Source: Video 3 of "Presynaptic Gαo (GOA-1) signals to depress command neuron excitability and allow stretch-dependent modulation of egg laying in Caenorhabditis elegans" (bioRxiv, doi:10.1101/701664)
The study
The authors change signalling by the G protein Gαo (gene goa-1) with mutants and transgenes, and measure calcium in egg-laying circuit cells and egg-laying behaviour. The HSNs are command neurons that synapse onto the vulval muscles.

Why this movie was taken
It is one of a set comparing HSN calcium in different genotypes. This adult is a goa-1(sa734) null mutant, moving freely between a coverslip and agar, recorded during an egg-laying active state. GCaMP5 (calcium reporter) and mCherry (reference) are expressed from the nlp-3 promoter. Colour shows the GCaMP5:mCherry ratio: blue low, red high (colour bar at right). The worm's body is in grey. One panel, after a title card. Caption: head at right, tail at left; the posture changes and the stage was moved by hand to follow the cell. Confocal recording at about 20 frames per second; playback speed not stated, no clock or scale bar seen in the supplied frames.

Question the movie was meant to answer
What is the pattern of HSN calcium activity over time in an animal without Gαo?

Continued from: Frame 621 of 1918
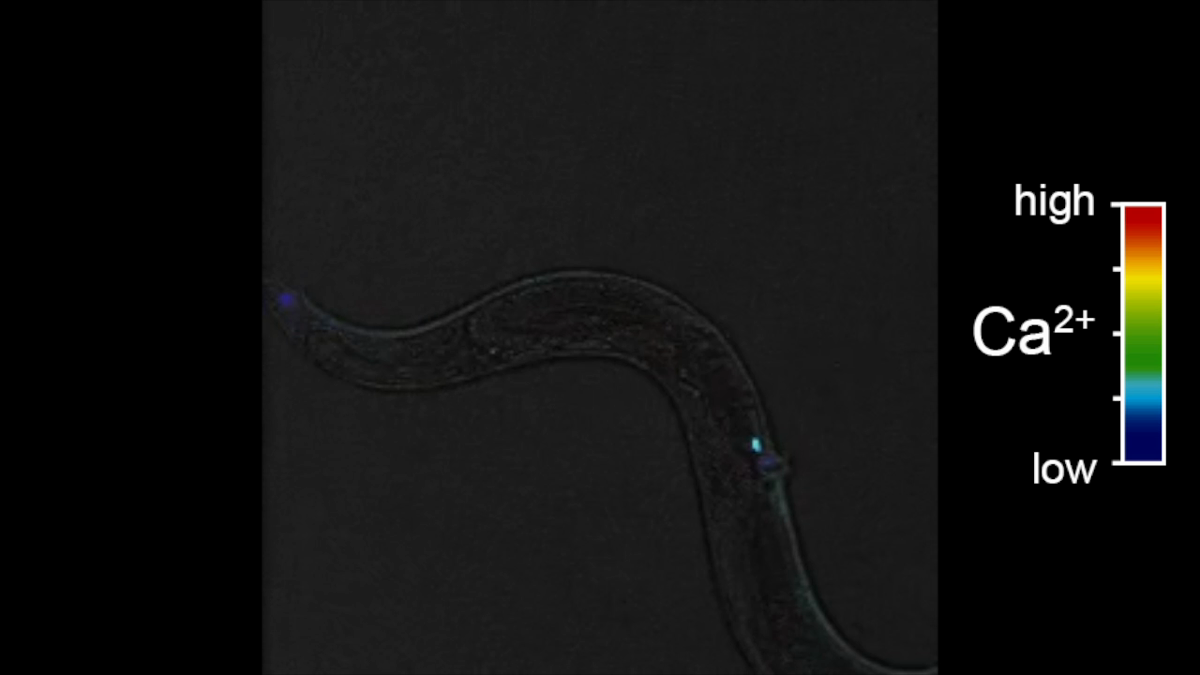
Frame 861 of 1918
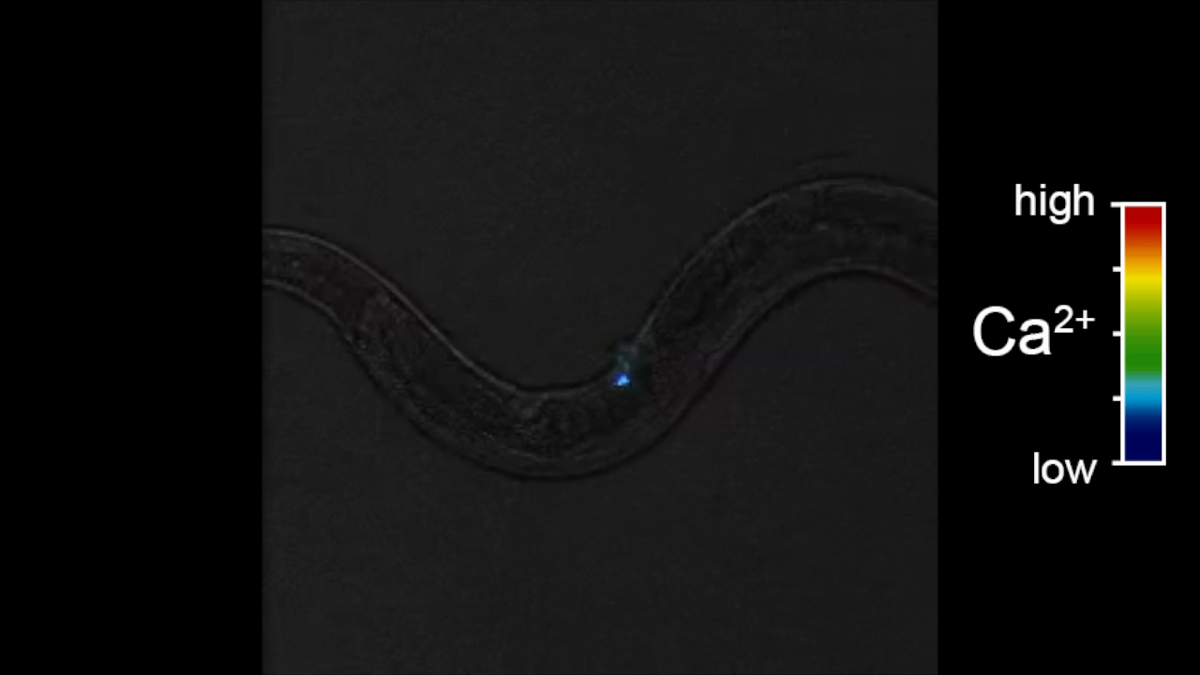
HSN's first transient finally ends early in this stretch. Its soma holds the shoulder near 0.33 of the scale for a while, then drops within a few frames, around frame 697, to about 0.2, the level seen before it fired. Such an abrupt end suggests that the remaining excitation stopped, for example through repolarising potassium currents, and not that calcium merely leaked away. Even without Gαo, HSN can switch off and recover fully. Brief partial lifts later on are neither sustained nor shared by the vulval presynaptic region, which stays low, and at least one comes as the soma dims, so focus probably explains them. HSN is quiet at the end.

The worm keeps crawling forward through the drop, and several bends pass the vulva, alternately shortening and stretching its ventral side, without visibly triggering HSN. Sustained forward crawling therefore does not need elevated HSN calcium at each moment, although a lasting effect of earlier transmitter release remains possible. No egg appears.

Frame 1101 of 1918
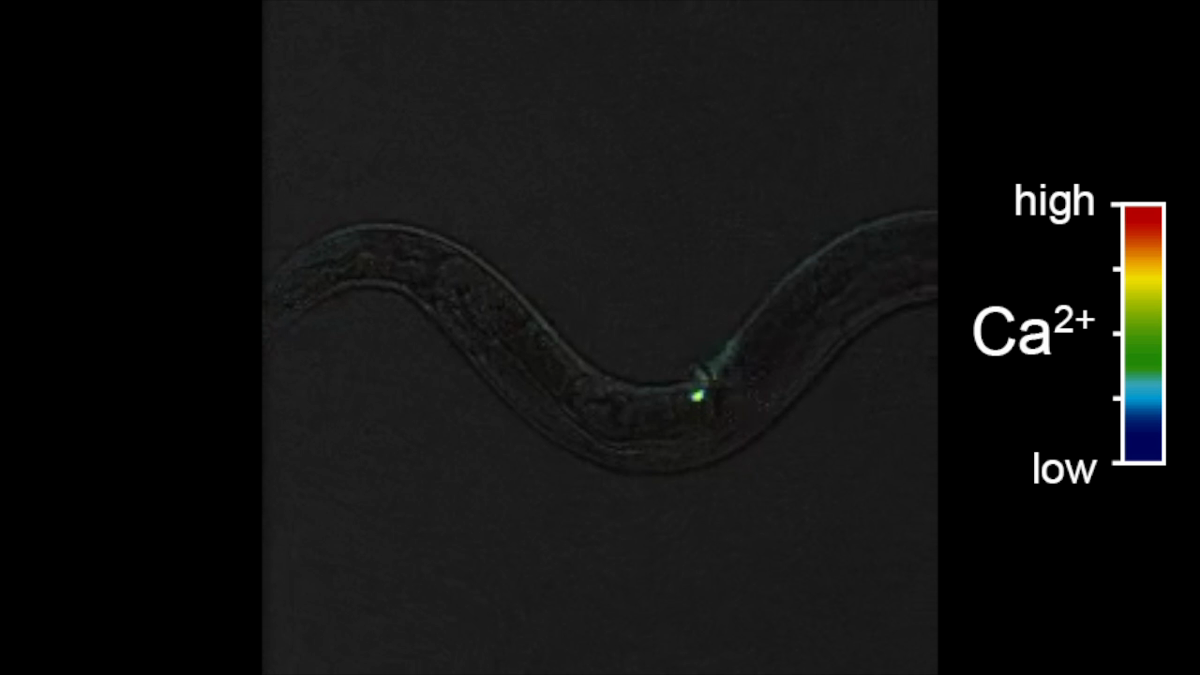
HSN fires a second clear transient, ending its second quiet gap. Its soma stays near or below 0.2 of the scale as the worm breaks off its forward run and reverses, taking the cell out of view. It is still a small, dim, low-calcium spot on the outer, stretched side of the deep midbody bend when it returns. Soon after forward crawling resumes, the soma rises between frames 1041 and 1053 and climbs to about 0.5, where it remains. The vulval presynaptic region rises in the same step and at first matches or exceeds the soma before settling lower, and the headward process brightens. Excitation has probably spread quickly through the axon, favouring release.

As with the first transient, the rise follows a switch from reversal to forward crawling, which strengthens a link with the forward state, though forward runs without firing show that the switch is not sufficient. Soma calcium stays high as the vulval region shifts into a ventral bend, which argues against a bending artefact. The ventral pharyngeal cell rises before HSN, but a tail cell stays low, so the activity is not body-wide. No egg appears.

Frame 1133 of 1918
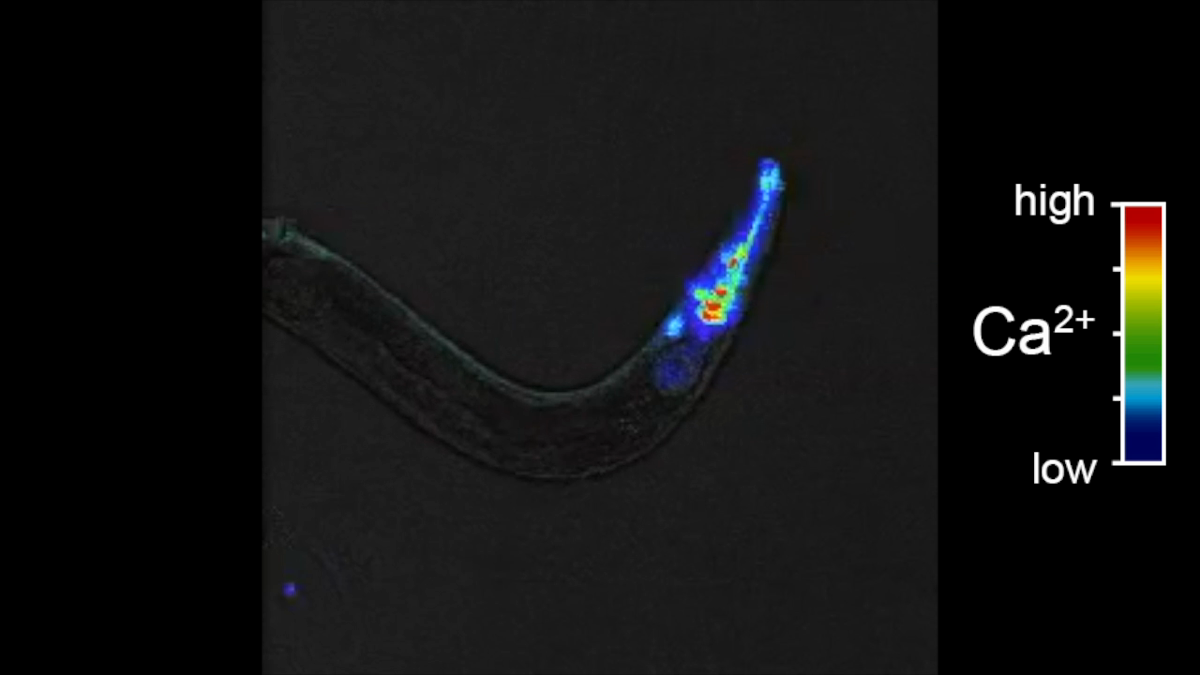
HSN's second transient subsides from its peak as the worm reverses, but it does not end. Soma calcium falls from about 0.5 of the scale to about 0.35, lifts briefly, and settles at 0.35 before the cell leaves view. This is the same kind of raised shoulder that followed the first peak, clearly above the quiet level of 0.2. The vulval presynaptic region and headward process are also still above their quiet level. Firing has therefore probably weakened, with pumps and exchangers clearing part of the calcium, and some transmitter release may continue. No egg appears.

The midbody slides tailward out of the ventral bend and the head is drawn back, swinging to the ventral side. The reversal is under way while HSN is still raised, so elevated HSN calcium does not compel forward crawling, even if both transients began with it. The fall coincides with the vulval region straightening, but one coincidence cannot show stretch feedback. The ventral pharyngeal cell is already back to low-to-middle calcium, so its transient ended separately from HSN's.

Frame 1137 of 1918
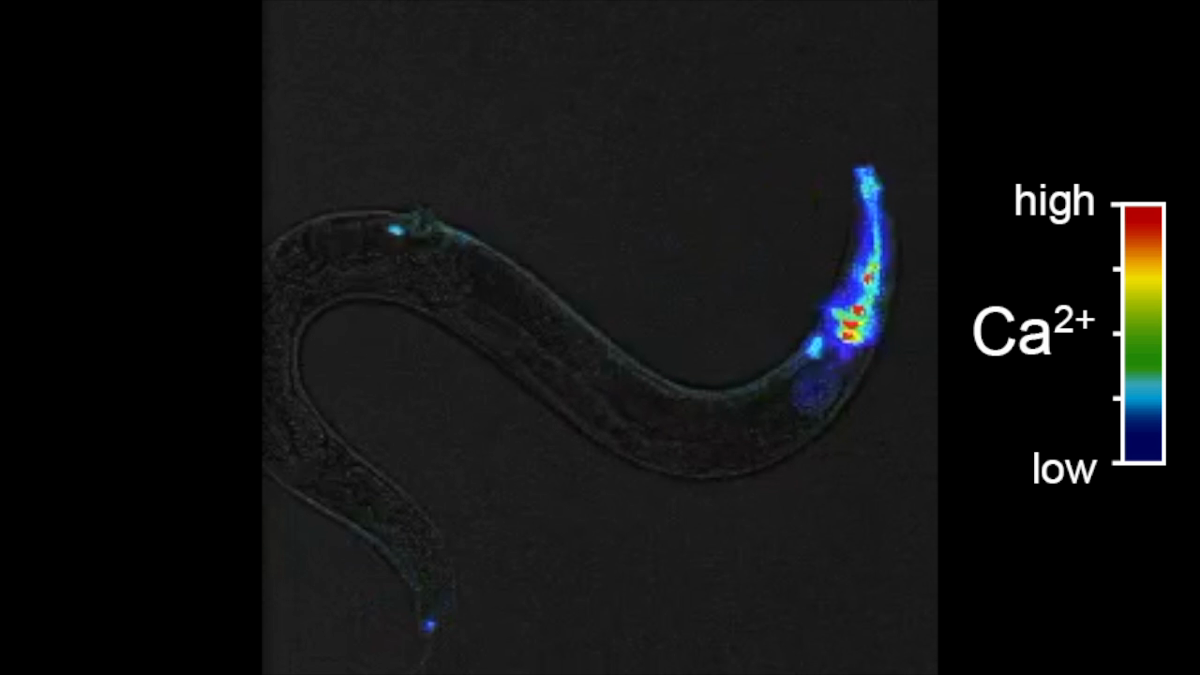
HSN's soma reads lower as the midbody comes back into view, at about 0.28 of the calcium scale, between the raised shoulder of its second transient and its quiet level of 0.2. The vulval presynaptic region and headward process are slightly lower too, but still above rest. This could be the transient winding down as excitation weakens and calcium is cleared. It cannot be called recovery: it is one brief view straight after a large stage shift, when focus and motion can distort a small cell's ratio, and it lies within the cell's usual flicker.

No egg is visible near the vulva, so this transient has not visibly led to expulsion. The tail pushes outward, suggesting that the reversal continues, although the stage shift hides most of the true movement. The ventral pharyngeal cell stays low-to-middle.

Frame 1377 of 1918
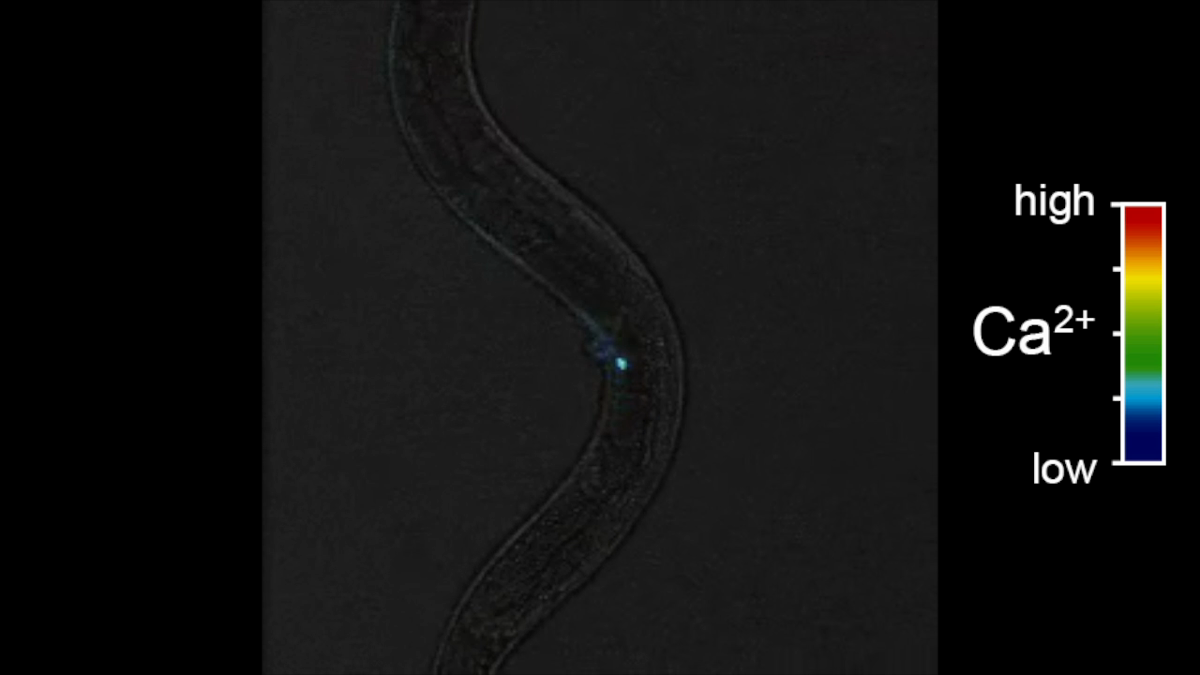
HSN's second transient continues on a long shoulder. The soma is back near 0.34 of the scale at once, so the lower reading in the last view was only a dip. It then stays well above the quiet level for most of this stretch, with a brief peak near 0.44 and one sharper, isolated one. It sinks close to rest for a short time, recovers to the shoulder, and ends only slightly below it, near 0.31. This looks like one prolonged bout with renewed bursts on its decline, not a separate third transient, although focus may contribute to the smaller swings.

The vulval presynaptic region stays raised on and off at first, then falls to rest while the soma remains elevated, as in the first transient. Late, weak activity may no longer invade the terminals, so strong release is unlikely by then. No egg appears.

The reversal ends and the worm crawls forward, its bends travelling tailward past the vulva. The soma's temporary sag falls in a ventral bend, but the shoulder persists through other ventral bends, so bending alone does not explain the signal.

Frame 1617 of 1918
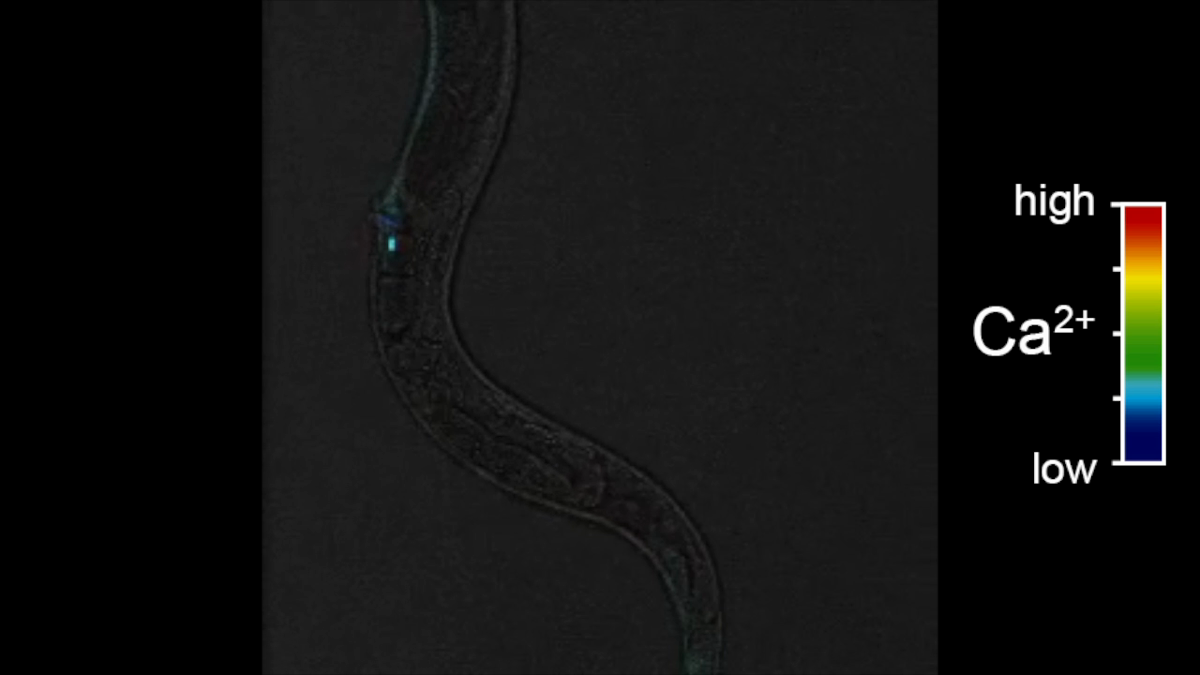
HSN's second transient ends and its third quiet gap begins. The soma holds the shoulder near 0.33 of the scale a little longer, then drops within a few frames, at about 1405–1409, to 0.2, repeating the abrupt end of the first transient. It then varies between roughly 0.15 and 0.3 without a sustained rise. The vulval presynaptic region stays low throughout. The soma lifts in the last view, but no further than earlier flickers, so this is not yet a transient. Without Gαo, other mechanisms, probably resting potassium conductance and calcium pumping, can still hold HSN quiet between bouts.

The body bends repeatedly, putting the vulva alternately on the inner and outer edge, without triggering HSN. The lowest soma value falls in a dorsal bend, which weakens the earlier hint that dips go with ventral bends.

No egg appears. Around the vulva the body shows no crowded row of eggs, as expected because goa-1 nulls lay eggs almost as soon as they are made and retain very few [PMC8496287]. A shortage of eggs may therefore explain why two strong transients brought no visible expulsion, though the faint body image cannot exclude an egg or two.

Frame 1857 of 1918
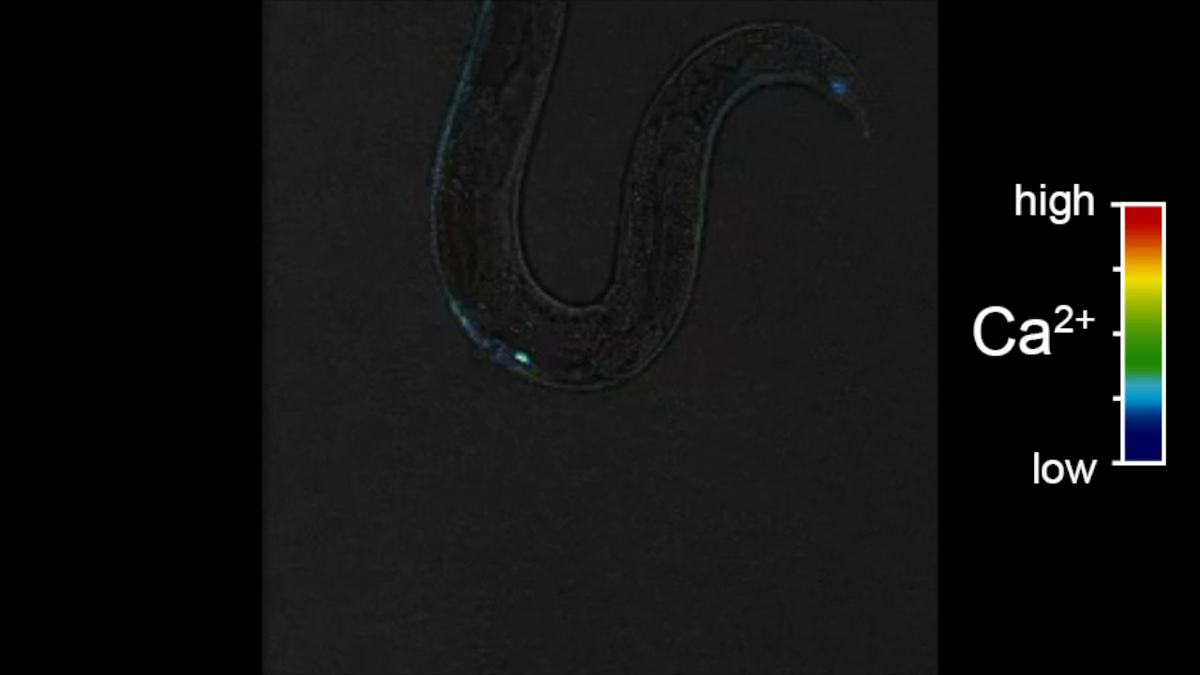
HSN fires again, and the worm lays an egg. The vulval presynaptic region brightens first or together with the soma, which climbs within a few frames to about 0.55 of the scale, and the terminals briefly match it. Soma calcium then swings between about 0.35 and 0.5 through forward-crawling bends. While it is still raised, an oval egg appears just outside the vulva between frames 1713 and 1717, where the agar was empty immediately before. A rounded body lying inside beside the vulva shortly earlier was probably this egg. HSN had been active for roughly 90 frames by then, so its transmitters had probably made the vulval muscles excitable enough to open the vulva fully. Muscle contraction itself is not reported here.

The worm stops advancing as the egg emerges and then reverses, so the stationary egg passes along its body to the head. Soma calcium peaks once more, near 0.6, just after expulsion, then falls to a shoulder near 0.33 that dips at times but persists to the end. The terminals fall to rest sooner. The ventral pharyngeal cell rises around the time of laying and again later, when HSN is already declining, so it does not simply follow HSN.

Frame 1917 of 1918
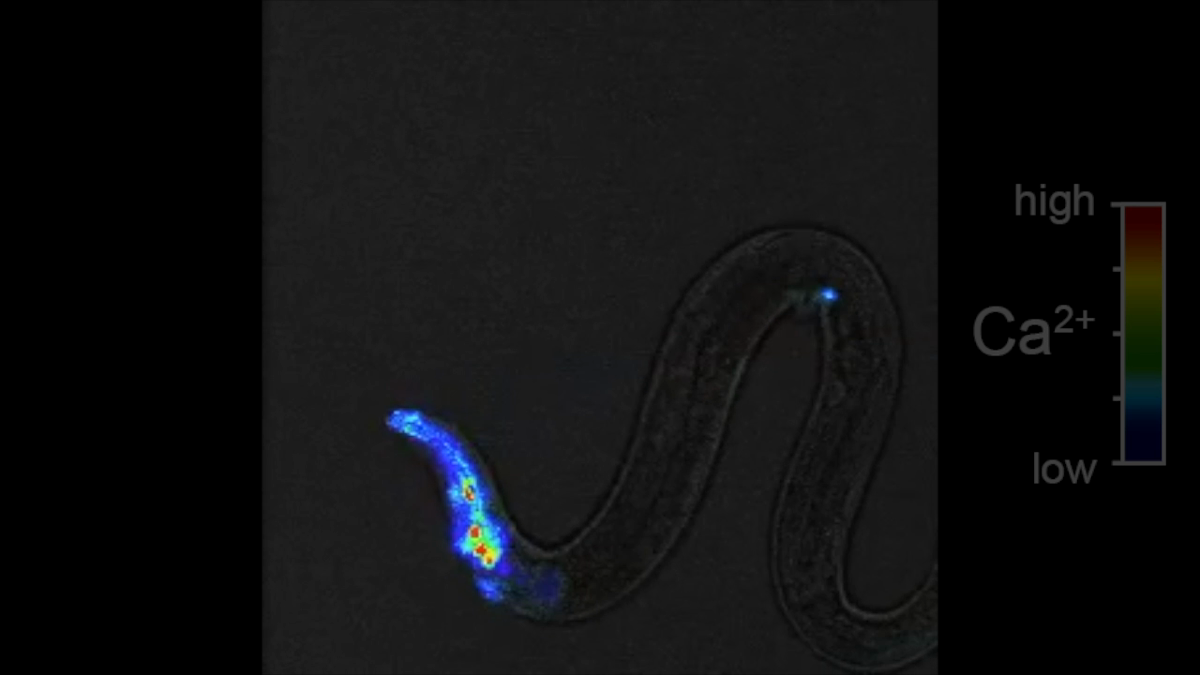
HSN's last transient ends just before the recording does. Its soma keeps the shoulder near 0.33 of the scale for the first half of this stretch, then drops within a few frames, at about 1897, to its quiet level near 0.2 and stays there. This is the third bout to end in this abrupt way. The vulval presynaptic region is already low. The drop comes as the worm reverses and the vulva enters the shortened edge of the next bend, but earlier bends did not control HSN consistently. No further egg emerges. The ventral pharyngeal cell also drifts down while other head neurons stay high.

Overall, this goa-1 null shows three prolonged HSN transients. Each has a peak past the middle of the scale and a long shoulder, and each ends in full recovery; only the last is accompanied by an egg. HSN is raised for about half of the recording but is not continuously active, so Gαo is not required for switching off. Whether its loss makes transients more frequent or longer needs comparison across many animals, and this active state says nothing about the inactive one.

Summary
HSN is a command motor neuron that releases serotonin and NLP-3 to make the vulval muscles excitable; Gαo normally restrains this circuit. Playback speed is unknown, so times are frame numbers. In this goa-1 null, HSN first appeared near rest (121) and stayed quiet through several reversals and forward runs until 365. It then fired three prolonged transients. In each, soma and vulval presynaptic calcium rose within a few frames, the soma peaked past the middle of the scale, and it then held a lower shoulder that ended abruptly. The first ran from 369 to about 697, the second from about 1045 to 1407, and the third from about 1617 to 1897. The first two brought no visible egg. In the third, an egg appeared outside the vulva between 1713 and 1717, and the worm then reversed past it. Excitation probably opens calcium channels in soma and axon, while repolarisation and calcium pumping end each transient.

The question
The movie answers for this one animal. Without Gαo, HSN calcium in this active state came as three separate, long transients, unevenly spaced, each returning to a baseline near 0.2 of the scale. HSN was raised for about half of the worm footage but was not continuously high. In the set's wild-type recording of equal length, HSN also fired about three times, but its soma was raised for about a fifth of the time and its peaks were mostly lower. This fits stronger or longer activity without Gαo, but the colour scales may not match exactly, and one animal of each kind without a clock gives no rate. This pair alone cannot show that transients become more frequent, and nothing here covers the inactive state.

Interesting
First, soma and terminals can separate: presynaptic calcium fell to rest well before the soma in all three transients. Terminals may clear calcium faster, or weak late activity may no longer invade them. I am moderately sure, since focus could contribute. Fast volumetric imaging with a synaptically tethered calcium reporter would test this.

Second, the first two transients each began as the worm switched from reversing to crawling forward. In other work HSN calcium peaks favour the forward state [PMC10081309]. Confidence is low, because earlier forward runs brought no firing and the third transient did not follow such a switch. Aligning many onsets to locomotion would test this.

Third, two strong transients brought no egg and the third did. This animal shows no crowded row of eggs near the vulva, unlike the wild type, and goa-1 nulls retain very few [PMC8496287], so egg supply may limit laying. I am sure of the egg's appearance, less so of the cause. Counting retained eggs and imaging HSN and vulval muscle calcium together would separate egg supply from muscle response.

